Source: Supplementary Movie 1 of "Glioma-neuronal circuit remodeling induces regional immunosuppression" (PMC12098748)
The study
The authors ask how glioblastoma cells, neurons and immune cells affect one another, and what part thrombospondin-1 (TSP1) made by the tumour cells plays. In one set of experiments, mouse cortical neurons are grown alone or with SB28 mouse glioma cells that have or lack TSP1, and neuronal calcium is filmed.

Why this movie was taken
It is the neuron-only condition, with no glioma cells added, the baseline for the two co-culture movies. Cortical cells from postnatal day 2.5 mouse pups were plated on coated coverslips and transduced with a virus carrying the calcium sensor GCaMP7f under the synapsin-1 promoter, so neurons express it (green, brighter when calcium rises). In the co-cultures, tumour cells were added five days after transduction and imaged 24 h later; the matching age here is assumed. Live epifluorescence in Tyrode's solution, 10x objective, one frame per second for 5 min (301 frames). Single panel; no scale bar or clock is visible in the frames shown.

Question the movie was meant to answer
What spontaneous calcium activity, if any, do the neurons show when cultured alone, in which cells and when?

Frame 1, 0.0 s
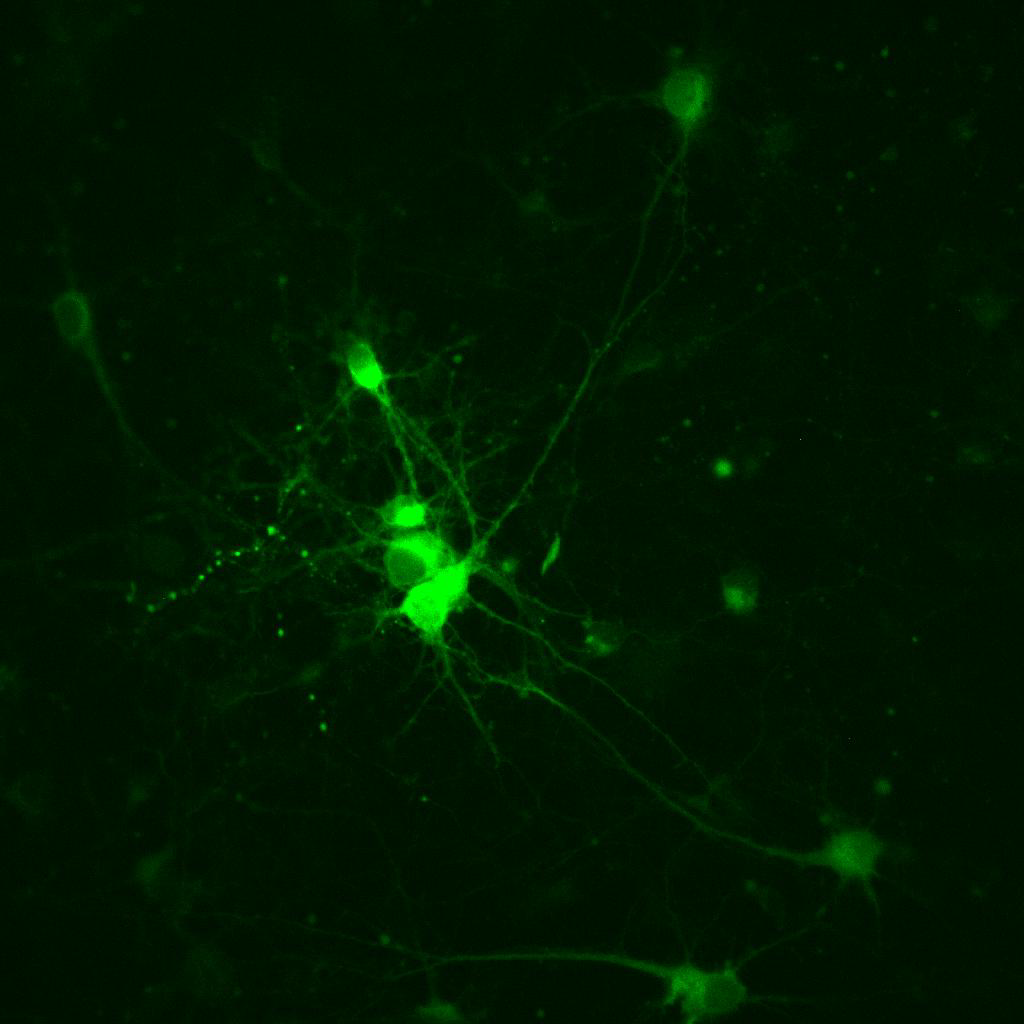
Cortical neurons taken from newborn pups have regrown dendrites and axons on the coverslip. Several cell bodies sit together in a tight cluster, and outlying neurons send long processes toward it, so there are routes for synaptic contact, although contact itself cannot be resolved here. In such cultures, spikes and glutamate receptor currents let calcium in through voltage-gated channels and NMDA receptors. GCaMP7f binds that calcium and brightens within a fraction of a second, then dims over roughly a second as pumps and exchangers clear it. At one frame per second, bursts should register, while single spikes may be missed or merged. The movie asks how much of this activity neurons generate without glioma cells, and whether they fire alone or together.

Most of the outlying neurons look intact, with smooth processes and, in several, a nucleus darker than the cytoplasm, as expected when the sensor stays out of the nucleus. The clustered neurons and the one just above them are far brighter, but a single frame cannot separate high calcium from high sensor expression or overlapping cells. The beaded process beside the cluster could be an axon with varicosities or a fragmenting neurite. Whether any cell is active now must be judged from changes in its own brightness.

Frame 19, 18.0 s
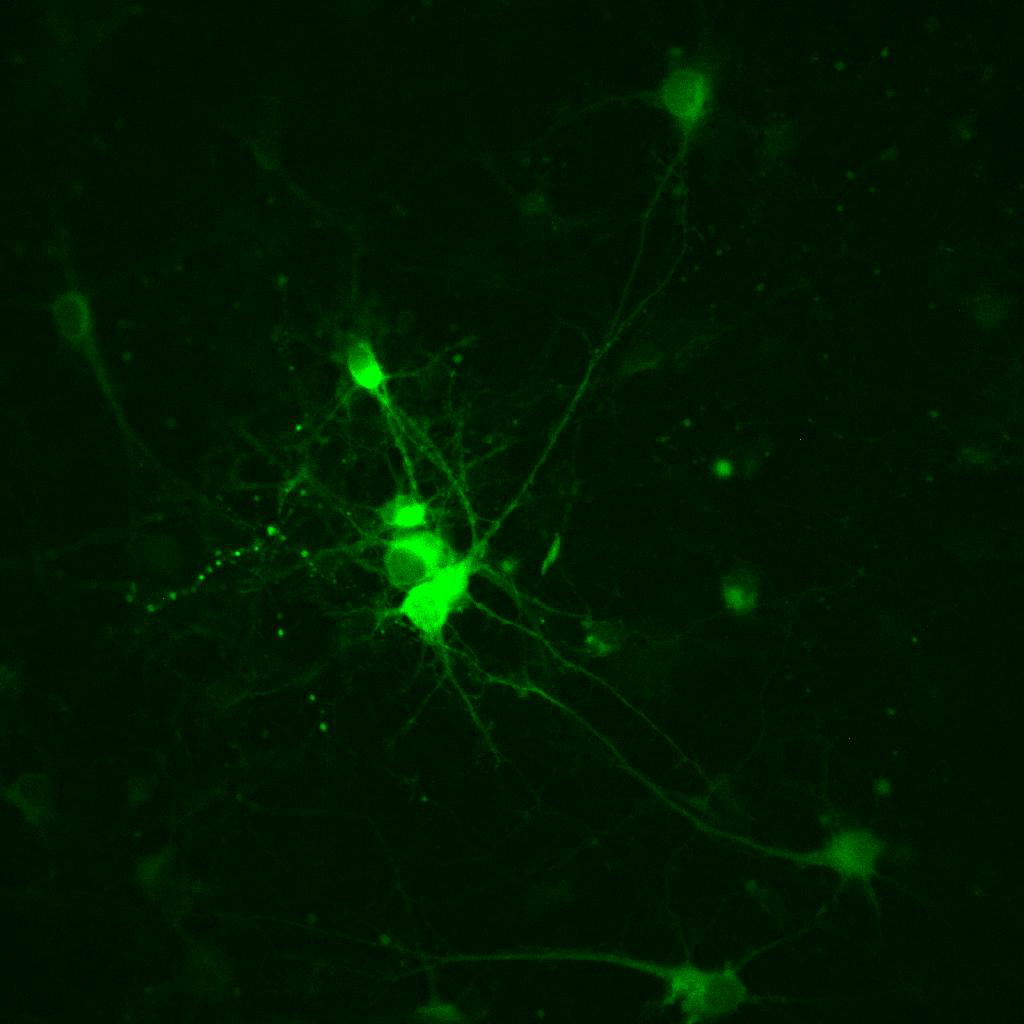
One neuron is already active on its own: at 5 s calcium jumps by about 30% in the far upper neuron's soma and spreads faintly along its dendrites, then falls back by about half within 3 s. No other neuron makes a comparable rise, so this was probably a short spike burst in that cell, or in a few weakly labelled partners, that failed to recruit the network. The rest stay quiet over these 18 s, and no shared flash runs through the field. The clustered neurons remain bright throughout, which argues against a short burst caught at the start. Strong sensor expression, overlapping cells or lastingly raised calcium remain possible, and the brightest somata are saturated and cannot reveal small changes.

The neuron just above the cluster holds steady over its nucleus, so it shows no sign of recovering from an earlier event. At 18 s the faint neuron near the lower left edge rises by about a fifth within one frame, a small calcium increase that needs to be followed. The beaded process keeps its spacing, so it is not visibly breaking up on this timescale.

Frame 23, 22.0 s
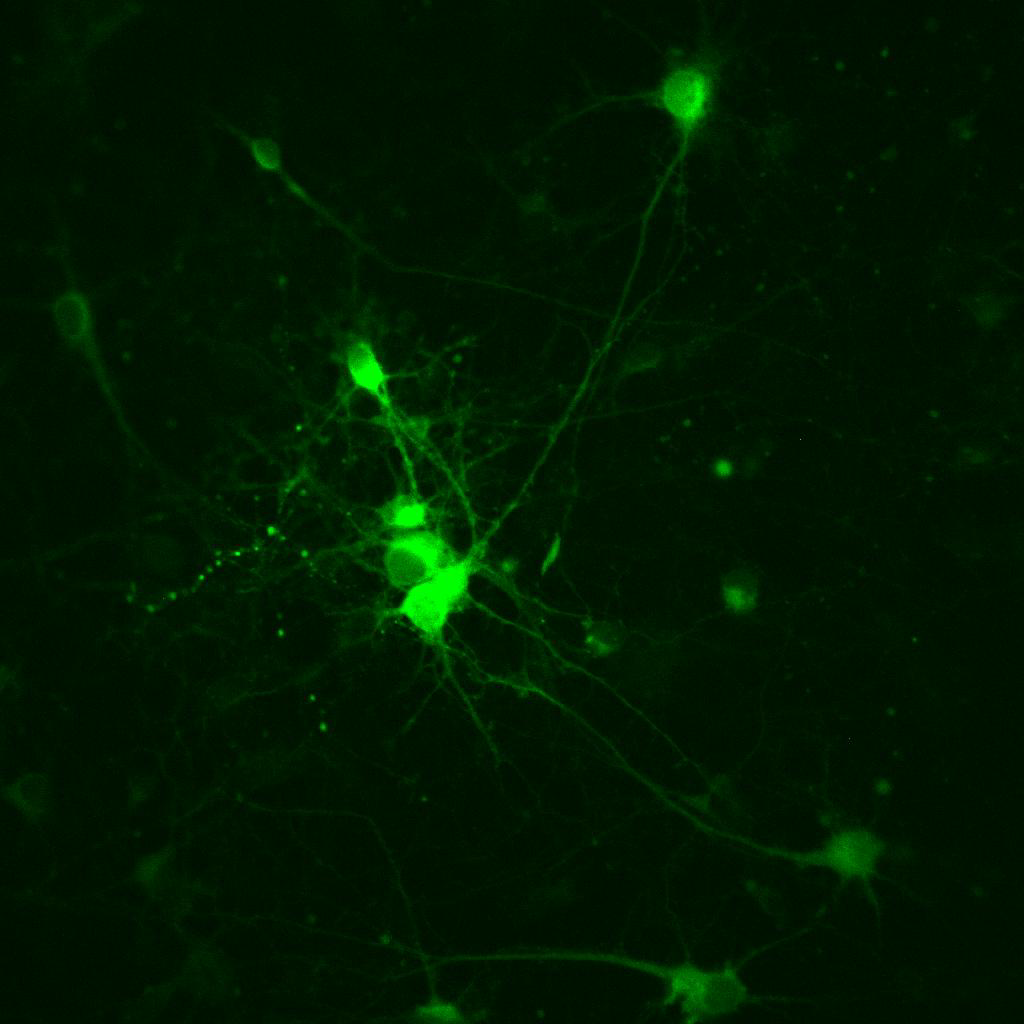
The neurons now fire together without any glioma cells: between 18 and 19 s, calcium jumps in several well-separated cells. GCaMP7f brightens in the far upper neuron and its dendrites, in processes around the cluster, in the neuron at the bottom edge, in the faint lower-left-edge neuron noted earlier, and in a neuron at upper left that was almost invisible at rest. Other neurons, including the lower-right one, change little, as do most round cell bodies to the right of the cluster, which argues against a lamp or focus change. Saturation may hide responses in the cluster somata.

The main rise fits within one frame. The lower-left-edge neuron, slightly raised at 18 s, may have started a second before the others, though a single small step is weak evidence for a leader. The decay takes seconds: fine dendrites lose half their rise in about 1 s, whereas the upper-left and far upper somata need about 3 s and are still clearly above rest at 22 s. This pattern suggests a short spike burst, probably spread by recurrent glutamatergic synapses, followed by calcium clearance and sensor unbinding. Silent neurons may be poorly connected or less excitable.

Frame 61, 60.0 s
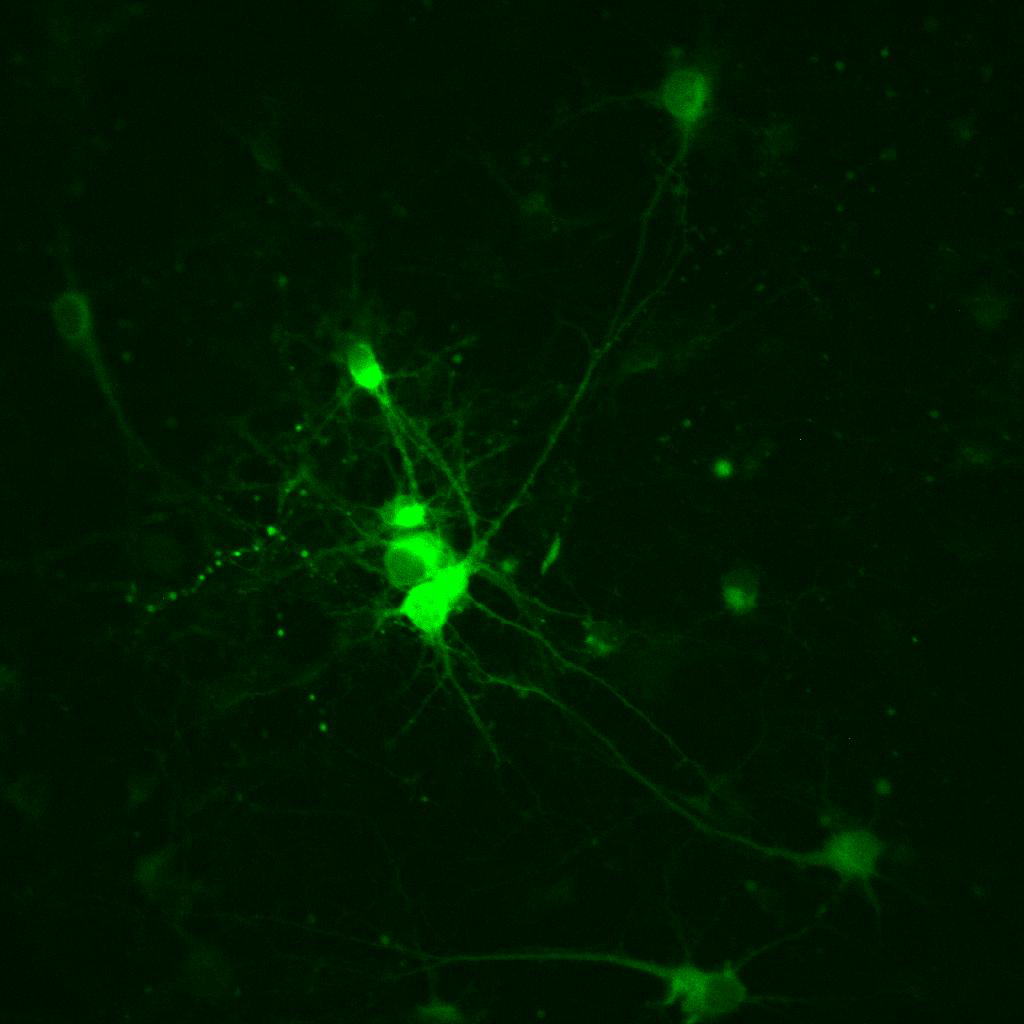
The neurons finish recovering from the shared burst and show no second one up to 60 s. The upper-left neuron and its long process, still raised at 22 s, are almost invisible again by 28 s, and the lower-left-edge neuron and the far upper neuron with its dendrites also fade. The lower-right neuron barely changes, so this is mainly calcium clearance rather than bleaching. The neuron just above the cluster joined the burst too: its nuclear region jumps by more than a third at 19 s and returns gradually until about 30–35 s.

A second kind of activity appears while the group is silent. A faint, out-of-focus star-shaped cell near the upper-left corner brightens at about 27 s, holds a flat plateau and fades by about 37 s, with no neuron following. Ten seconds at a steady level is unlike the sharp neuronal bursts. Calcium release from internal stores in a glial cell with leaky promoter activity is a reasonable guess; astrocyte transients in brain slices last about 15 s on average (PMC6277884).

Silences of tens of seconds also separate burst episodes in other cortical cultures, where cellular adaptation is thought to delay the next one (PMC3795681); it is not measured here.

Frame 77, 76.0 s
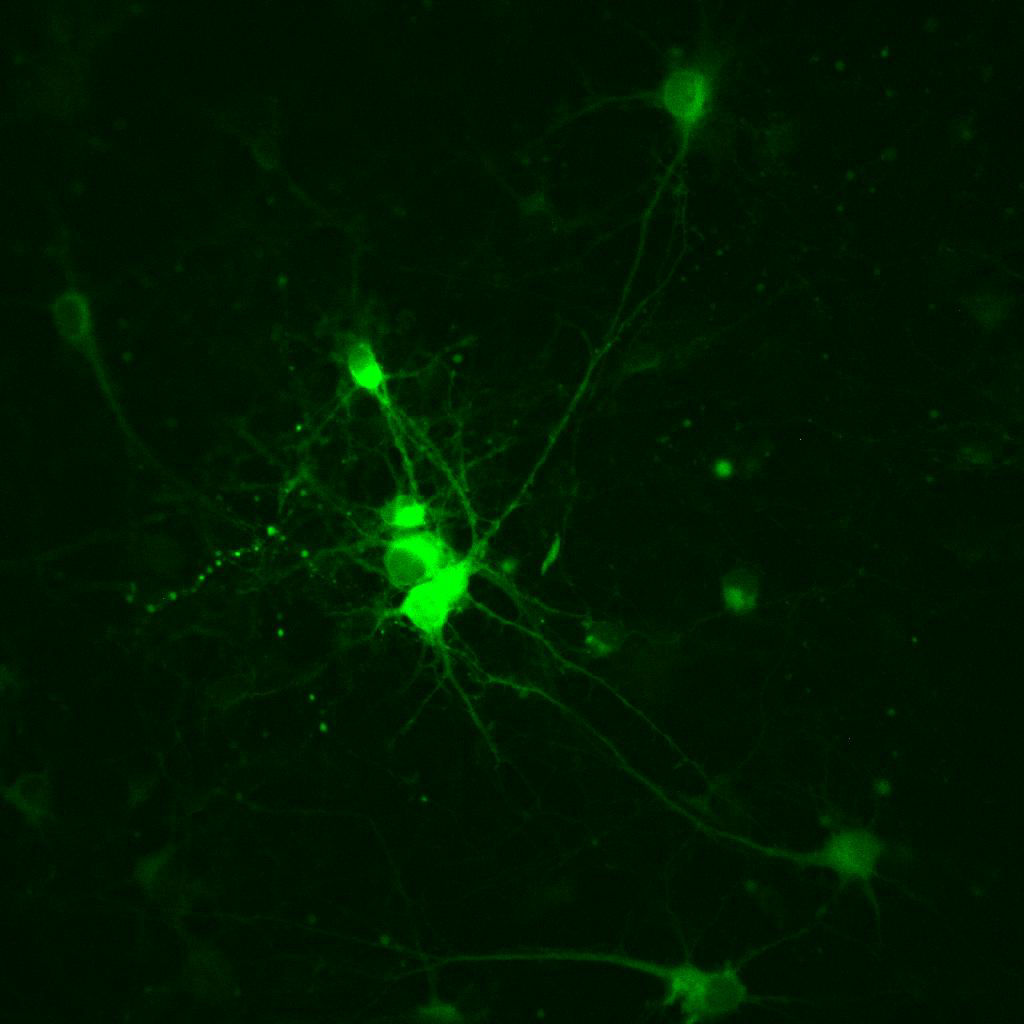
Individual neurons now raise calcium without recruiting the whole network. Between 61 and 62 s a faint neuron near the right edge jumps to nearly twice its resting signal together with its thin process and terminal tuft, then fades most of the way back by 68 s. The far upper neuron shows no matching rise, so this is probably a short spike burst confined to one cell or a few, perhaps too weakly connected to trigger the rest. The star-shaped cell near the upper-left corner also repeats its slow plateau, from about 66 to 75 s, again without the neurons following.

By 76 s a modest rise appears elsewhere: the far upper neuron's soma and dendrites brighten within one frame, and the lower-left-edge neuron rises by about a fifth, as it did one second before the first burst. Some fine neurites near the cluster also sharpen, while the upper-left and lower-right neurons and the round cell bodies barely change, arguing against a lamp effect. Two members of the 18–19 s burst are therefore active again. This is either a partial network burst or the start of a larger one.

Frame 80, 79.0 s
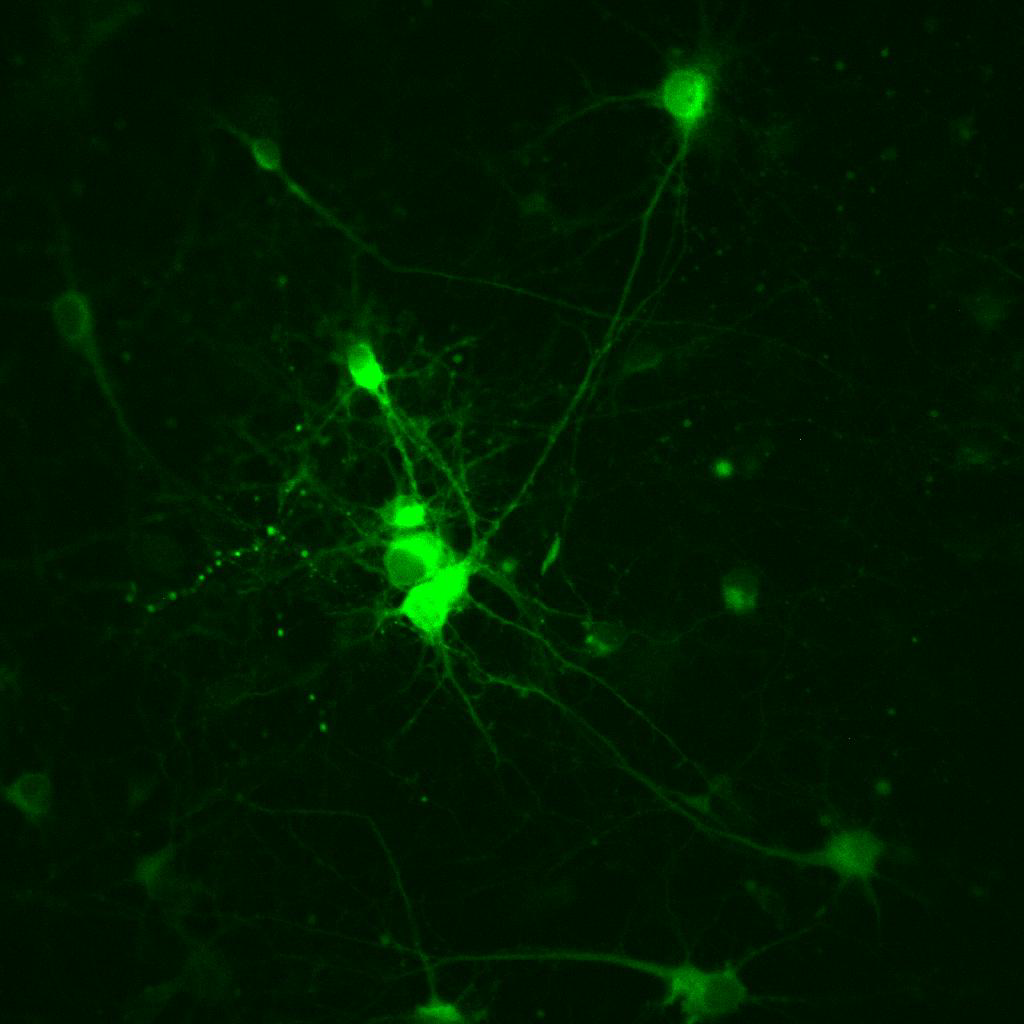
The neurons fire a second shared burst, about 58 s after the first. Between 76 and 77 s, GCaMP7f jumps in largely the same set: the far upper neuron and its dendrites, the upper-left neuron, the bottom-edge and lower-left-edge neurons, and the fine neurites around the cluster. The lower-right neuron and most round cell bodies again change little. This repeat favours a stable, synaptically coupled group over chance coincidence, though synapses are not tested here.

The modest rise at 76 s was the burst's beginning or a small lead-in, since nothing was raised at 75 s. The far upper and lower-left-edge neurons therefore started before the upper-left one, and the lower-left-edge neuron also rose early in the first burst; one-second sampling limits any finer order.

Calcium is already clearing: the far upper neuron's fine dendrites lose half their rise in about 1 s. By 79 s the far upper soma keeps about two thirds of its rise and the upper-left soma slightly more, because it peaked a second later. The two somata then decay at the same pace, so the contrast is mainly between thin processes and cell bodies.

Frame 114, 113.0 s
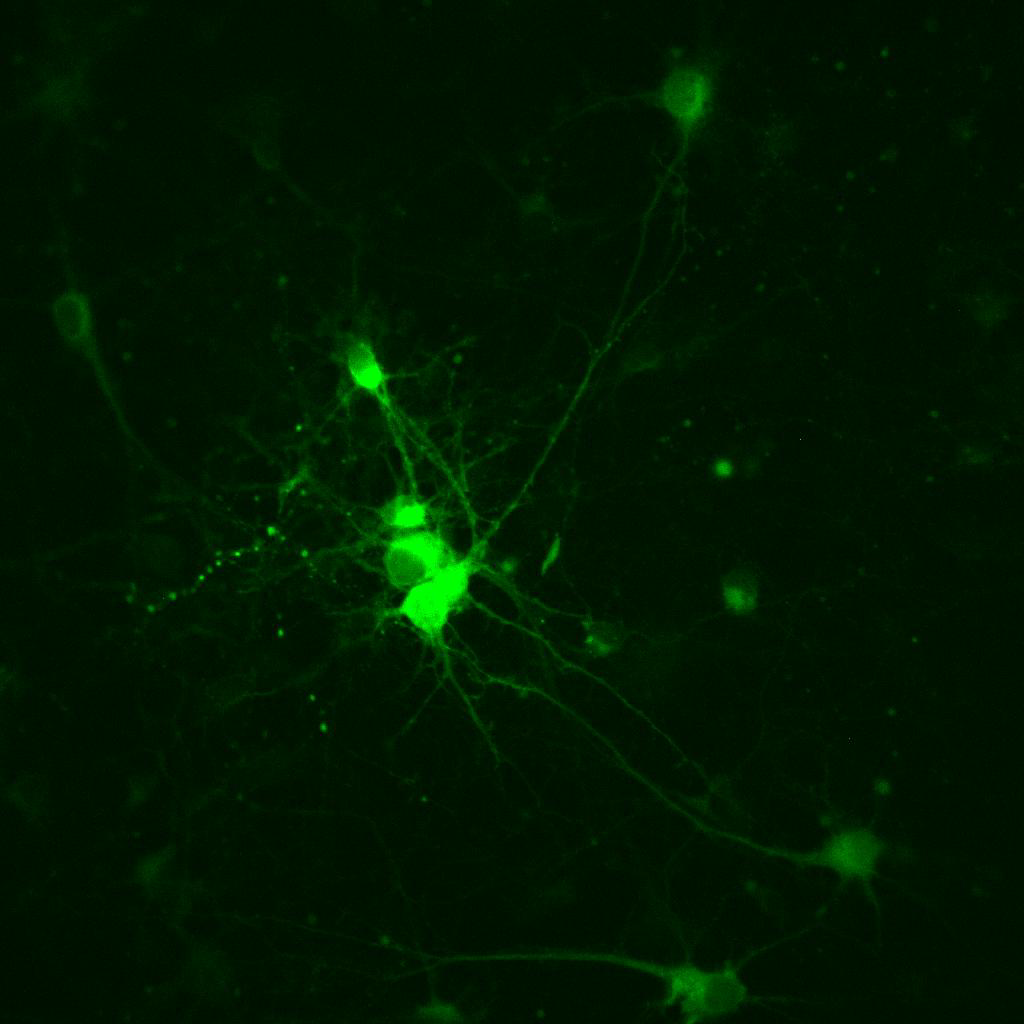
The neurons clear the calcium from the second shared burst and return to a quiet state, with no third burst up to 113 s. The upper-left neuron and its long process fade almost to invisibility by 85–90 s. The lower-left-edge neuron, the bottom-edge neuron and the far upper neuron's dendrites also dim, while the lower-right neuron and round cell bodies hold steady. Calcium extrusion and sensor unbinding therefore explain the fading better than bleaching. The neuron just above the cluster again dims slowly over its nucleus, until about 90 s, repeating its course after the first burst and strengthening the case that it takes part.

At 102–103 s the far upper neuron makes a small rise of its own, about 17% over its soma, and the rest of the group does not follow. As at 5 s, activity in this one cell is not enough to set off a burst.

From about 109 s the star-shaped cell near the upper-left corner brightens for a third time, well under way at 113 s. It climbs over several seconds, as before, rather than jumping like a neuron. A pause of 36 s is still shorter than the roughly 58 s between the two bursts.

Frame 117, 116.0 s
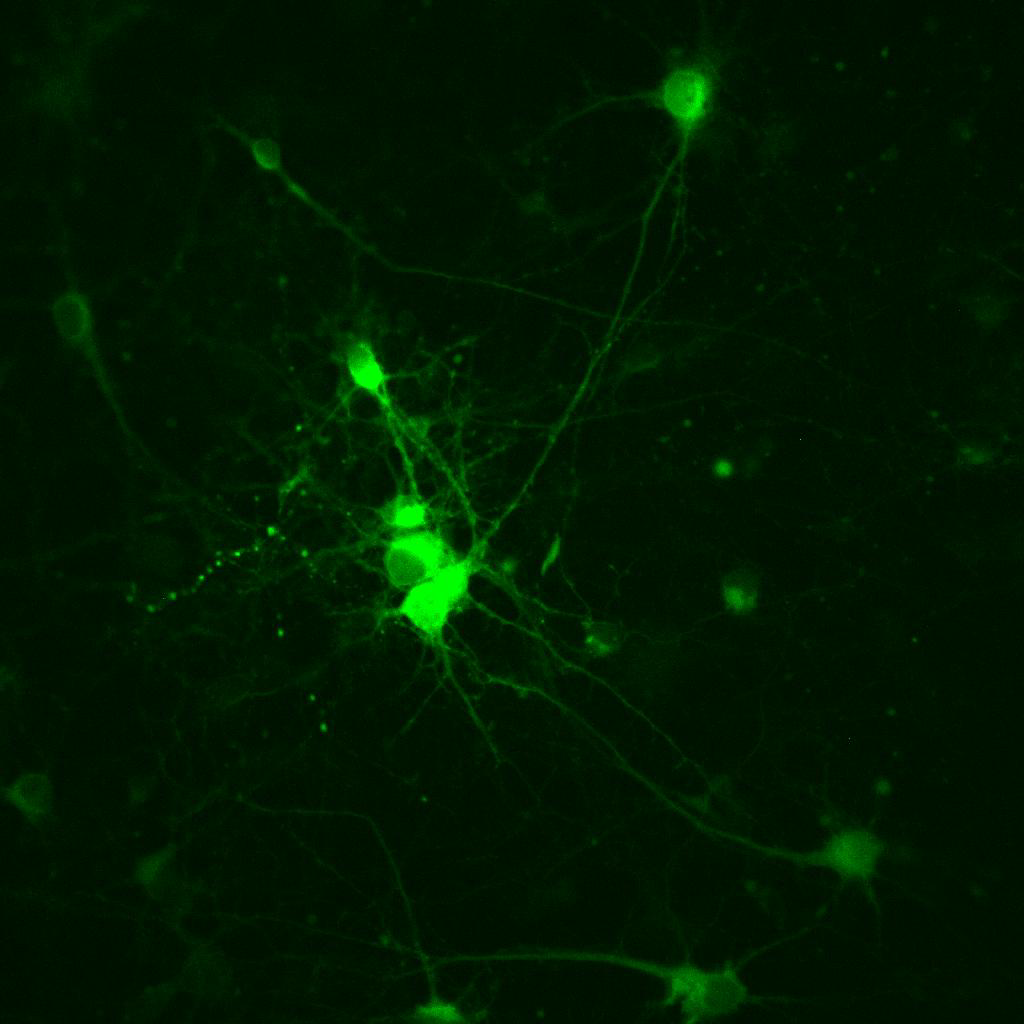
The neurons fire a third shared burst, only about 37 s after the second, so the earlier 58 s gap was not a fixed rhythm. Variable gaps fit a network that recovers from each burst and is then set off by chance spiking, though three bursts are too few to prove it. Between 113 and 114 s, calcium jumps in the familiar group: the far upper, upper-left, lower-left-edge and bottom-edge neurons. The right-edge neuron that fired alone at 62 s, recognisable by the same soma, process and tuft, nearly doubles its signal too, so it is linked to the group. The lower-right neuron responds little; one round cell body beside the cluster rises by about a quarter.

Dendrites of the neuron just above the cluster brighten sharply in step, which is better evidence that it takes part. The star-shaped corner cell was already climbing from 109 s and continues through the burst on its own slow course, so its rise was not a neuronal lead-in.

Fine dendrites fade mostly by 115–116 s, while the far upper and upper-left somata both still hold more than half of their rise, as expected if thin processes clear faster.

